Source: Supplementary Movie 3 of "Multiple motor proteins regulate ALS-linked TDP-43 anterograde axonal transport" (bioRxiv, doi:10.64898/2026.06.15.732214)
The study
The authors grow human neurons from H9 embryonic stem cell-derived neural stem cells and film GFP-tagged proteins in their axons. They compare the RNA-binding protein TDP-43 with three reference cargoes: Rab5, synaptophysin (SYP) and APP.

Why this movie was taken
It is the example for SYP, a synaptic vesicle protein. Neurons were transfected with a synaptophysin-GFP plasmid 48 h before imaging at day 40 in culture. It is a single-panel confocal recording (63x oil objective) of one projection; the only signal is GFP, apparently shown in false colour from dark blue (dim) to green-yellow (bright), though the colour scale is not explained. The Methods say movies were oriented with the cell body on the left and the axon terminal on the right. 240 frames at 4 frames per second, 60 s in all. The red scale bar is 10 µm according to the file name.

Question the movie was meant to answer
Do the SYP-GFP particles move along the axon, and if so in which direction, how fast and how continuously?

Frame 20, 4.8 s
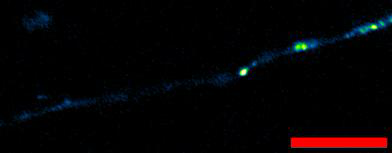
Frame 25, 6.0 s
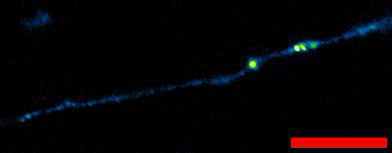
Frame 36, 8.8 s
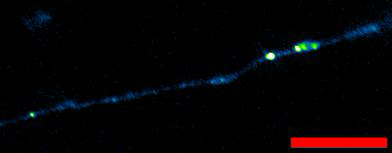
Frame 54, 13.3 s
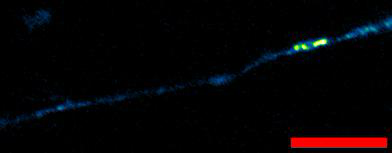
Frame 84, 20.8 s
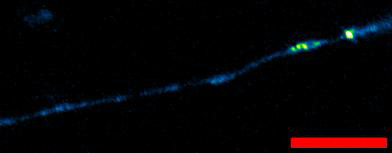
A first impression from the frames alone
The carrier's stopping place was occupied before it arrived. Frames: a small stationary punctum sits at the neck of the most distal swelling. A faint trace is there at 3.3-6.8 s, it is clearer at 13.3-15.3 s, and at 17.1 s it lies just ahead of the carrier. The carrier, which had passed through the previous cluster in about 2 s, stops within about 0.2-0.3 µm of that site at 18.3 s and does not leave for nearly 42 s. The axon visibly widens just beyond this point. Established: in other neurons synaptic vesicle carriers pause preferentially at particular sites. Inference: this is a pre-existing capture site (resident carrier, actin or active-zone scaffold, or a microtubule end at the swelling's neck), so the stop may be set by place and not by random motor detachment. This sharpens the earlier notes, which reported the stall but did not stress that its location was marked about 15 s beforehand. One carrier at one site could still be coincidence.

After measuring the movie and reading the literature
Vesicle carrier parks at an already occupied spot
In one film of one human nerve fibre, a bright package of synaptic-vesicle protein stopped for 42 seconds where a small spot already sat, but a single such stop could easily be chance.

Synaptic-vesicle carriers run, pause and sometimes stay. The question is whether the place where the brightest synaptophysin carrier stayed was special beforehand. What would decide it is missing: no later carrier crosses the site, there is one SYP film, and no marker of microtubules or scaffolds.

The place was marked. At the mouth of the most distal swelling, where summed signal across the axon roughly triples, a small spot sat at 2.8-5.5 s and at 12.8-16.6 s, the two positions agreeing within 0.15 µm. The carrier settled 0.15-0.2 µm from it and stayed 42 s, to the end of the film. So the observation holds for one carrier at one site, with two corrections. The spot cannot be followed between the windows, because the swelling loses focus, so it need not be one object. And the carrier first halted for over 2 s, 1.3-1.9 µm short of the spot, inside the thin neck.

Full-rate frames suggest a dim spot moving along the neck to the site at 11.3-12.8 s (p = 0.003 against shuffled frames, none in the reverse direction). Controls weaken it: 12 of 72 other windows on this axon score as high, and the brightening of the resident spot is matched by 4 of 6 comparison spots. It remains a lead.

Does the mark explain the stop? The same carrier passed three of three brighter stationary spots in the previous swelling without pausing, so occupied places do not generally stop it. Stationary spots cover about 30% of its route; with three stops, the chance that at least one falls on a spot is 0.62-0.70. In the APP film many particles cross a stationary bead freely. I hold an effect of place and coincidence about equally likely. Mechanism is untested.

The source preprint measures synaptophysin pauses, static particles and speeds (Figs 1-3), but nothing I saw there says where particles stop. The idea is established elsewhere: in cultured neurons these vesicles stop at predefined sites, and more often when a piccolo-bassoon vesicle is present, 76% against 45%, with chance modelled. In worms, repeated pause places are read as microtubule ends, and occupied places were set aside for this very ambiguity. A review also lists stationary cargo as a source of local jams. What remains new is one human-neuron example at the mouth of a swelling.

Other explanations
1) Coincidence, about 45%, level with the leading reading. Stationary puncta cover 28-33% of the route at +/-3 px, so at least one of three stops matches by chance with p = 0.62-0.70. 
2) Physical hindrance by the thin neck or the spot ahead (one form of a place effect). For: it halted over 2 s inside the thin segment, 1.3-1.9 µm short. Against: it moved on and parked at the widening. Axon width is near the resolution limit, so untested.
3) The punctum is only the edge of the blurred swelling: about 5% for the late window (discrete round spot, prominence 25-96), about 20% for the early one.
4) Light bleeding ahead from the bright carrier: under 3%; the spot is there in frame 12, over 100 px ahead of the carrier, and is separated from it by a dark gap in frames 56-66.
5) The carrier is an overexpression aggregate and not a physiological carrier: cannot be excluded with one channel.

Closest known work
Nearest: PMC3103415 (opened; Bury & Sabo 2011). Synaptic vesicle transport vesicles (STVs) pause at predefined sites, several vesicles can pause at one site in turn or together, and STVs pause in 76% of encounters with a pause site holding a piccolo-bassoon vesicle versus 45% without one; chance was modelled; mean STV pause about 107 s; many vesicles ignore pause sites. Same: a carrier stops where another vesicle sits, others are ignored. Differs: two colours, hundreds of events, 7-8 DIV neurons; here one event in a human stem-cell-derived neuron, with SYP-GFP at both. Left as new: only the single example and its position at the mouth of a swelling.
PMC7873188 (opened): in C. elegans, vesicle precursors pause or pass at repeated places read as microtubule ends; places with stalled vesicles were set aside because a mover might stop because of them. Same ambiguity.
PMC6823667 (opened; review): cites Sood 2018 for stationary cargo and actin-rich regions stalling moving cargo; the primary paper was not found by search and not opened.
PMC10959120 (title and opening only): vesicle precursor transport in human iNeurons; not read for stop sites.

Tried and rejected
Forerunner as firm evidence: rejected after controls; its score is matched in 12 of 72 control windows (some may hold real particles), p <=0.003 in 2 of 72, and it was chosen after seeing it, with focus returning and an 8-px compression edge at x = 336. Brightening of the punctum as proof of new cargo: rejected, since 4 of 6 comparison puncta also rise 1.36-2.3-fold relative to the same reference. Continuous persistence of the punctum over 2.8-16.6 s: not measurable. Later arrivals in the neck: no streak above 3.3 in frames 72-200 or 2.5 in frames 200-240, so no further test of the site. Tail on the parked carrier in frames 217-227: new arrival or split, undecided. Summed brightness at merging: carrier saturates the display.

